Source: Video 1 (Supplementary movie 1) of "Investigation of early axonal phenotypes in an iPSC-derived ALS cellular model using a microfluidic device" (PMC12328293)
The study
The authors build a microfluidic device whose narrow micro-slits separate axons from cell bodies, and use it to compare lower motor neurons induced from human iPSCs (doxycycline-driven NEUROG2, ISL1 and LHX3) with and without the homozygous ALS mutation FUS_H517D.

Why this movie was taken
It is the representative control recording (Control_4, no FUS mutation) for live imaging of mitochondria in axons. Cells were in normal medium at about 12 to 15 days of differentiation. MitoTracker Green labels mitochondria (green). The narrow single-panel field lies along a micro-slit, about 500 µm from the cellular compartment. 280 frames, 5 s apart; the printed clock (min:s) runs from 00:00 to 23:15. The stated field is 8.28 µm wide and 82.8 µm high, although the file's pixel proportions (25 by 200) do not match this exactly. Which end faces the cell body is not stated.

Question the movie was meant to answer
How do mitochondria in the axon behave over time, and do any change position, and in which direction?

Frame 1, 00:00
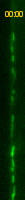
A human motor neuron axon, or perhaps a few bundled together, runs along a micro-slit about 500 µm from the cell-body compartment, carrying mitochondria that supply ATP and buffer calcium far from the soma. From other neurons we know that kinesin-1, coupled through Miro and TRAK adaptors, carries mitochondria outward along microtubules, while dynein-dynactin brings them back. Anchors such as syntaphilin hold many in place, so a typical axon mixes long-stationary mitochondria with a smaller moving pool. This recording, probably from the FUS-normal control, asks how much of each behaviour occurs here and in which direction, as a baseline for FUS_H517D axons.

At the start, the axon holds roughly a dozen separate mitochondria or short clusters in single file. Most are rods a few micrometres long aligned with the axon, as expected of organelles confined in a thin process along microtubules. They lie closer together toward one end of the segment, with wider gaps elsewhere; the longest, fainter streak could be one mitochondrion or several end to end. MitoTracker Green reports mainly where mitochondria are, so a brighter rod, like the one enlarged, need not be more active. One frame cannot tell anchored from moving mitochondria, and the soma's direction is unknown.

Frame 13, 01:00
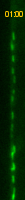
Most mitochondria in this axon stay anchored over the first minute, while a few make short, local moves, none yet a sustained run. In the crowded part, a rod that had reached toward the brightest mitochondrion shifts about 1-2 µm within ten seconds (00:30 to 00:40), away from it and against a small neighbour. The two then hold a hooked shape to 01:00. A brief motor pull, by kinesin or dynein, could do this; Opa1/mitofusin-driven fusion would also join them, but at this resolution they may merely touch or overlap. The brightest mitochondrion bends at the same moment, so the two may have been linked or pulled together.

The long faint streak now reads as three pieces, and its first piece shifts slightly back and forth, so it was either several mitochondria end to end or one that has divided. Near the sparser end, a faint elongated mitochondrion draws into a shorter, brighter body after 00:40, more likely by compaction or overlap than a rise in activity.

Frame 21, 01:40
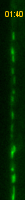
One mitochondrion in the crowded part of the axon appears to resume transport after a pause of nearly a minute. The hooked pair holds until 01:35. By 01:40 only the small neighbour remains there, and the next rod along has abruptly become broader and brighter, as if the larger partner had jumped about 4 µm and now overlaps it. That is roughly 0.8 µm/s, within the range of kinesin- or dynein-driven transport, and it continues the direction of its earlier shift. The clean separation favours touching or overlap over stable fusion at 01:00, although a Drp1-type division cannot be excluded.

Near the sparser end, probably the same mitochondrion that compacted earlier first backs up by less than 1 µm. After 01:15 it reverses and covers about 3 µm in 25 s, ending almost against its neighbour. This slower to-and-fro could reflect opposing motors or a tether giving way. Both net moves head toward the crowded end, whether outward or somaward is unknown; most other mitochondria stay put, as expected if anchored.

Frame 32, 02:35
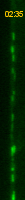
The mobile mitochondrion in the crowded part of the axon probably keeps travelling, making this the first sustained run. By 01:50 the rod it overlapped is narrow again and the next long mitochondrion has brightened. A bright swelling then advances along that one to the field edge by 02:10. About 6 µm in the first 10 s fits continued motor-driven transport and favours passing over fusion, although it cannot be told apart from the mitochondrion it now overlaps.

Other mitochondria make short pulls the opposite way. Between 02:15 and 02:25, the bright body of the bent mitochondrion shifts 1-2 µm toward the sparser end and comes to lie beside its other limb, so this is either a folding organelle or two sliding past each other. A faint mitochondrion near the sparser end also jumps about 2 µm to its neighbour, then partly returns by 02:35, perhaps because a tether recoils or opposing motors compete. Most others hold position within about 1 µm, probably anchored.

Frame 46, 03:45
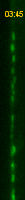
A second mitochondrion in this axon probably begins a sustained run, toward the sparser end and opposite to the first. From 02:35 to 03:20 the bright body beside the bent mitochondrion creeps only about 1-2 µm toward the crowded end. By 03:30 it has gone, leaving a dimmer, S-shaped mitochondrion, and an extra brightening then passes up the faint chain at 03:35. By 03:45 that brightening has faded and a new rod fills a gap farther on. One traveller passing anchored mitochondria explains this sequence, covering about 27 µm in 20 s, roughly 1.3 µm/s, although its identity is inferred across overlaps.

This favours two overlapping organelles over a single folded one, although a Drp1-type division just before departure remains possible. Opposite runs suggest both kinesin and dynein work here. The mitochondrion that had jumped near the sparser end returns by 02:45 and stays. In the crowded part, a faint mitochondrion closes on its small neighbour, touching or overlapping it by 03:45; most others remain in place.

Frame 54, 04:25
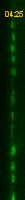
The axon now carries two mitochondria in succession toward the sparser end, probably by the same motor family, while most neighbours stay anchored. The earlier runner passes alongside a faint mitochondrion at 03:50, overlaps the last rod at 04:00, then emerges alone and nears the field edge by 04:10. It keeps to roughly 1.2-1.5 µm/s, and this separation supports the passing-traveller reading.

A second, faster one probably starts from the crowded end, where the endmost mitochondrion brightens briefly at 03:50. A bright spot then moves up the faint chain at 04:00, with successive brightenings beyond it, until a new rod lies past the others at 04:25. That is nearly 70 µm at about 2 µm/s, if these are one organelle. Such long runs without reversal suggest well-engaged motors, but kinesin and dynein both remain possible.

The new rod at 03:45 was probably two organelles: a faint one lingers, then by 04:20 shifts about 2-3 µm beside its neighbour, perhaps tugged by the passing traveller or its own motors.

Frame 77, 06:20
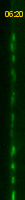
The axon goes quiet after its second fast traveller leaves: that mitochondrion is gone from the sparser end by 04:45, presumably still running on its motors. No new sustained run is evident over the next 95 s, which suggests transport here comes in bursts on a largely anchored population.

The anchored mitochondria still flex. The faint pair, side by side since 04:20, repeatedly slides apart and realigns. By 06:20 one partner is offset about 2 µm toward the crowded end. This supports two separate organelles rather than a stable fusion; brief motor pulls against a tether could drive it.

Nearer the sparser end, a compact bright mitochondrion lengthens by about 1 µm and dims at 05:40, partly recompacts by 06:00, then stays longer and dimmer. Stretching, or two overlapped organelles sliding apart, would spread the same MitoTracker Green over more length, so the dimming need not mean lost membrane potential. In the faint chain, one rod shifts about 1 µm toward the crowded end by 05:05, then holds.

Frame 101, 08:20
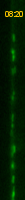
The axon's quiet phase probably ends as a faint, small mitochondrion is hauled toward the crowded end. It first shows clearly in the empty gap beyond the faint pair at 08:05, then overlaps the chain from about 08:15 to 08:20, having covered about 14 µm at roughly 1 µm/s. Its dimness suggests a small organelle, and its passage past the chain's anchored members, which stay put, again looks selective. Where it came from is not clear.

One anchored mitochondrion near the sparser end makes a halting local move. It stretches toward the endmost mitochondrion at 06:40 to 07:00, almost touching it, then recompacts and brightens by 07:20. It edges toward the crowded end, backs up by about 1 µm at 08:00, then shifts about 2.5 µm by 08:20 to lie against its next neighbour. Dimming when long and brightening when short suggest the same dye is being redistributed, rather than a change in membrane potential. Opposing motors or a yielding tether could produce this stop-and-go movement; contact here does not show fusion.

The faint pair keeps sliding: aligned by 07:00, offset at 07:40, realigned by 08:00, with one partner now slightly toward the sparser end. At the crowded edge, the bright mitochondrion brightens at 08:00 and a faint extension reaches about 2 µm toward the sparser end by 08:20.

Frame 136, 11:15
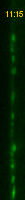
A fast mitochondrion crosses the whole visible axon toward the crowded end without stopping. It enters from the sparser end at about 09:30, shows as a short spot in the gaps at 09:45, 09:50 and 09:55, and reaches the crowded end by 10:05: about 74 µm in 35 s, a steady 2.1 µm/s. Such a run needs well-engaged motors, and its passage past every anchored mitochondrion shows that residents need not block the track. The earlier faint traveller also continues the same way to about 08:35, at roughly 1 µm/s.

The anchored pool keeps flexing. The halting mitochondrion near the sparser end stays pressed against its neighbour until 10:45, a bright joint body. By 11:15 they have parted: the neighbour remains, while the mobile one trails as a faint strand back toward the endmost mitochondrion, which looks broader and brighter, probably because the two overlap. Clean separation after over two minutes favours contact over lasting fusion, although brief fusion followed by Drp1-type division is possible.

One partner of the faint pair slides about 2 µm toward the crowded end and back more than once before realigning by 11:15. A chain rod shifts over 1 µm toward the sparser end at 10:15 and returns by 10:45, suggesting elastic tethering. The crowded-edge extension lengthens and shortens locally, more like stretching or sliding than an arrival.

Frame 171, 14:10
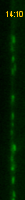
The axon stays mostly anchored and no sustained run is evident, but a small bright mitochondrion in the crowded part creeps about 1 µm toward the crowded end between 11:45 and 13:40, then holds. Its nearest rod on that side barely moves, so this is not field drift. At roughly 0.01 µm/s it is a hundredfold slower than the earlier runs, which suggests a slipping tether or local pulling rather than processive motors.

The mitochondrion at the crowded edge shifts outward by over 1 µm by 12:15, and from 12:40 it reads as two pieces. Drp1-type division would do this, but so would overlapped organelles sliding apart, and part now lies beyond view.

One partner of the faint pair swings more widely: offset toward the sparser end at 12:40, toward the crowded end by 13:10, and back again by 14:10. Crossing its partner both ways further supports separate organelles. The halting mitochondrion stretches to its neighbour by 12:40, then withdraws by 14:10, still tethered or pulled both ways.

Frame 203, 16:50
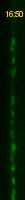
Two mitochondria travel this axon in opposite directions and at very different speeds, which suggests motor engagement is set organelle by organelle rather than for the axon as a whole. A small one makes a halting journey toward the sparser end. From 15:05, when a rod near the crowded end looks lengthened and two-part, it reaches the bright mitochondrion as a second lobe at 15:55 and lies just past it by 16:05, about 18 µm at 0.3 µm/s. It pauses there until 16:25, then moves 1-2 µm further and rests near the chain at 16:50. Pauses and weak motor engagement could explain its pace; a Drp1-type fragment is possible but less likely, since the spot can be followed through most frames.

Meanwhile a fainter, fast mitochondrion enters from the sparser end at 15:55 and crosses the whole field toward the crowded end by 16:40, about 76 µm at 1.7 µm/s. It passes the slow one near the chain around 16:30, and the two become hard to tell apart there.

Two chain rods shift together about 1 µm toward the sparser end between 15:05 and 16:25, while the next rod does not follow, suggesting local pulling on shared tracks or tethers. The faint pair aligns at 15:05, separates, and nearly realigns by 16:50. The halting mitochondrion recompacts, brightening as its dye concentrates.

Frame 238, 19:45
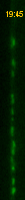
Transport picks up in both directions while most mitochondria in this axon stay anchored. A small organelle leaves the crowded-edge group by 18:00 and reaches the bright mitochondrion by 18:10, about 14 µm at 1.4 µm/s, then lingers there as an extra lobe. From 18:25 another small mitochondrion enters at the sparser end and runs toward the crowded end, slipping past the residents; it averages 0.9 µm/s over about 60 µm and reaches the tail of the bright mitochondrion by 19:35, where it stops.

A third leaves the crowded edge at 18:50-18:55, heading the other way at about 0.7 µm/s, and stalls on the chain by 19:30. That overlap explains why the chain rod next to the bright mitochondrion is brighter without shortening at 19:45. The two opposed travellers meet near the chain around 19:25. As they do, another spot moves off toward the sparser end at about 1.5 µm/s and joins the next rod beyond by 19:40; it is probably the lingering lobe moving on, but identities cannot be followed through the overlap.

Among the anchored pool, one partner of the faint pair moves 2-3 µm toward the sparser end by 17:50, to lie along the next mitochondrion; a strand bridges back from 18:15, then mostly withdraws. This further supports separate organelles. The body beside the endmost mitochondrion draws alongside it by 19:15.

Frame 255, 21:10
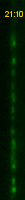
The two travellers that met near the chain each continue in their own direction, so the axon now carries slow, stop-and-go transport both ways. The one stalled on the chain rod moves on toward the sparser end: that rod dims by 20:00 as the next small mitochondrion brightens, the brightening reaches the near part of the two-part rod by 20:10-20:15 and its far part by 20:20, lingers until about 21:05, then leaves as a faint spot in the gap by 21:10. This is about 17 µm in 75 s, roughly 0.2 µm/s including a pause of more than half a minute. Intermittent motor engagement or a brief tether could explain it.

The other, paused as a lobe at the tail of the long, formerly brightest mitochondrion, leaves it at 20:25 and moves toward the crowded end. It shows as a separate lobe at 20:30, overlaps the small bright mitochondrion at 20:40, and reaches the crowded-edge group by 20:55, about 14 µm at 0.5 µm/s. Successive positions in a straight sequence favour one moving organelle over local sliding, and the anchored mitochondria it passes regain their earlier look.

The endmost mitochondrion gains a faint extension 2-3 µm outward, probably its companion sliding past it. Most others remain anchored.

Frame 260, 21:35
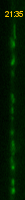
Another mitochondrion, long and thin, is now hauled toward the crowded end, entering from beyond the sparser end. It appears at the field edge by 21:20 and, by 21:35, its leading tip reaches the endmost mitochondrion. About 11-12 µm in 15 s, near 0.8 µm/s, fits motor-driven transport. It stays roughly 6 µm long and straight, suggesting that the whole organelle is being hauled along microtubules rather than one end stretched. It lies slightly to one side of the anchored row, so it may follow another track, or a neighbouring axon if this is a bundle.

The slow traveller also advances, but toward the sparser end. Its spot crosses the gap and by 21:20 brightens a faint mitochondrion, which dims by 21:25 as the next becomes brighter and slanted. That is about 0.7 µm/s, faster than its halting average because it no longer pauses, until it rests alongside through 21:35. The latter mitochondrion had already lengthened at 21:20, so stretching probably contributes. Most others stay anchored, so traffic in both directions appears selective.

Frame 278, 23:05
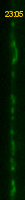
The long mitochondrion and the slow traveller pass each other beside the endmost mitochondrion, each stalling and then resuming in its own direction. The slow traveller leaves the slanted mitochondrion at 21:45, overlaps the endmost one by 21:50 and pauses there for about 45 s. From 22:35 it moves on toward the sparser end, overlaps the long mitochondrion at 22:40-22:45, and emerges as the small mitochondrion behind it at 22:50, where it holds. That is about 8 µm in 15 s, near 0.5 µm/s, so it is neither a fragment of the long one nor probably a new arrival.

The long mitochondrion's tip wavers by under 1 µm to 22:20 and has backed up 1-2 µm by 22:35. It recovers by 22:50, then covers roughly 8-9 µm in 15 s, about 0.6 µm/s, reaching the slanted mitochondrion. It stays about 6 µm long but bows to one side, as if following a curved or neighbouring track. Its restart as the slow traveller clears it may mean they were obstructing or pulling on each other, though chance timing is possible. The clean separation favours passing over fusion.

At the crowded edge, one mitochondrion lengthens from about 22:30 and joins its neighbour in a hooked outline, by overlap or possibly fusion. Most others remain anchored.

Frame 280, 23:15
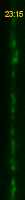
The long mitochondrion slows again alongside the slanted one, so its motors are still working in a stop-and-go way as the recording ends. It advances just over 1 µm toward the crowded end by 23:10, then holds to 23:15. It stays about 6 µm long and its trailing end has cleared the endmost mitochondrion, so the whole organelle moved. The two tips now lie side by side rather than end to end, which favours passing over fusion. A brief tether, a crowded track or opposing motors could cause the stall.

The slow traveller, which had rested behind it near the sparser end since 22:50, shifts 1-2 µm farther the same way in the last frame, probably the start of its next step. The crowded-edge hook persists and the rest stay put.

Overall, this axon keeps most mitochondria anchored, probably by tethers, while small and long travellers pass in both directions, some crossing the whole field without stopping and others in halting steps. Which direction is outward remains unknown.

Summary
This axon keeps most of its mitochondria at fixed posts, probably tethered to microtubules or actin, while motors carry a few past them in both directions throughout the recording. Such a mix would supply local ATP and calcium buffering while still redistributing organelles. One mitochondrion ran toward the crowded end at 01:35-02:10. Two then ran the opposite way in succession, at about 1.3-2 µm/s, from about 03:25 to 04:40. Toward the crowded end, a faint one probably followed at 08:05-08:35, one crossed the whole field at 2.1 µm/s at 09:30-10:05, and another crossed at 1.7 µm/s at 15:55-16:40. A slow, halting one moved toward the sparser end at 15:05-16:50. From 18:00 traffic was denser: short runs left the crowded edge, a small mitochondrion came from the sparser end at about 0.9 µm/s, paused, and reached the crowded group by 20:55, while another left the crowded edge at 18:50 and worked in steps to near the sparser end by 22:50. There it passed a 6 µm mitochondrion that had entered at 21:20 and was moving the other way at 0.6-0.8 µm/s between pauses. Clear lulls lay between about 04:45 and 08:00 and between 10:05 and 15:00, when anchored mitochondria stretched, recompacted and slid past neighbours by 1-3 µm. Many contacts separated cleanly, which favours overlap over lasting fusion, though brief fusion and fission cannot be excluded.

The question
The movie answers this in large part. Most mitochondria stay within about 1-3 µm of their posts for 23 minutes, and a minority change position in both directions, with average speeds of about 0.2-0.9 µm/s when halting and 1.3-2.1 µm/s when running without pause. The best-followed travellers are the one emerging at 03:45-04:10, the full-field run at 09:30-10:05, the small one from 18:25 and the long one from 21:20. Identities are less secure where travellers overlap, especially at about 16:30 and 19:25. Small, dim travellers can be hidden by brighter residents, and the signal fades over the recording, so the count is a minimum. Because the soma's direction is not given, neither direction can be called anterograde or retrograde, nor assigned to kinesin or dynein. One axon, or small bundle, without a genotype label or mutant comparison says nothing about the effect of FUS_H517D.

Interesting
First, travellers in the same axon use two styles: non-stop runs across the whole field and journeys broken by pauses. In reconstituted transport, kinesin-1 is excluded from TRAK complexes carried by dynein, which avoids a tug-of-war (PMC10011603); non-stop runs would fit one motor type being engaged, and pauses could reflect weak engagement or tethers. Confidence is high for the two styles and low for the cause. Following many axons with labelled TRAK or motors would test whether style follows the motor set.

Second, some "anchored" mitochondria repeatedly shift and return, notably the faint pair (04:20-19:45). This suggests elastic tethers opposing motor pulls. Confidence is moderate for the reversible movement and low for the mechanism. Syntaphilin loss raises mitochondrial transport in a human neuromuscular model (PMC12590865); here its knockdown, or acute motor inhibition, should change these excursions, and photoactivating one partner would show whether they share matrix.

Third, slower travellers often stop beside residents: on the chain, beside the endmost mitochondrion and beside the slanted one. Simple obstruction is unlikely to be the whole reason, since fast runs at 09:30 and 15:55 passed every resident without stopping. Shared docking sites, or opposing travellers impeding each other, are alternatives; residents are also so frequent that some stops will coincide by chance. Confidence is moderate for the pauses and low for the cause. Two-colour imaging of mitochondria with microtubules or syntaphilin, comparing pause rates at occupied and empty sites, could separate these explanations.

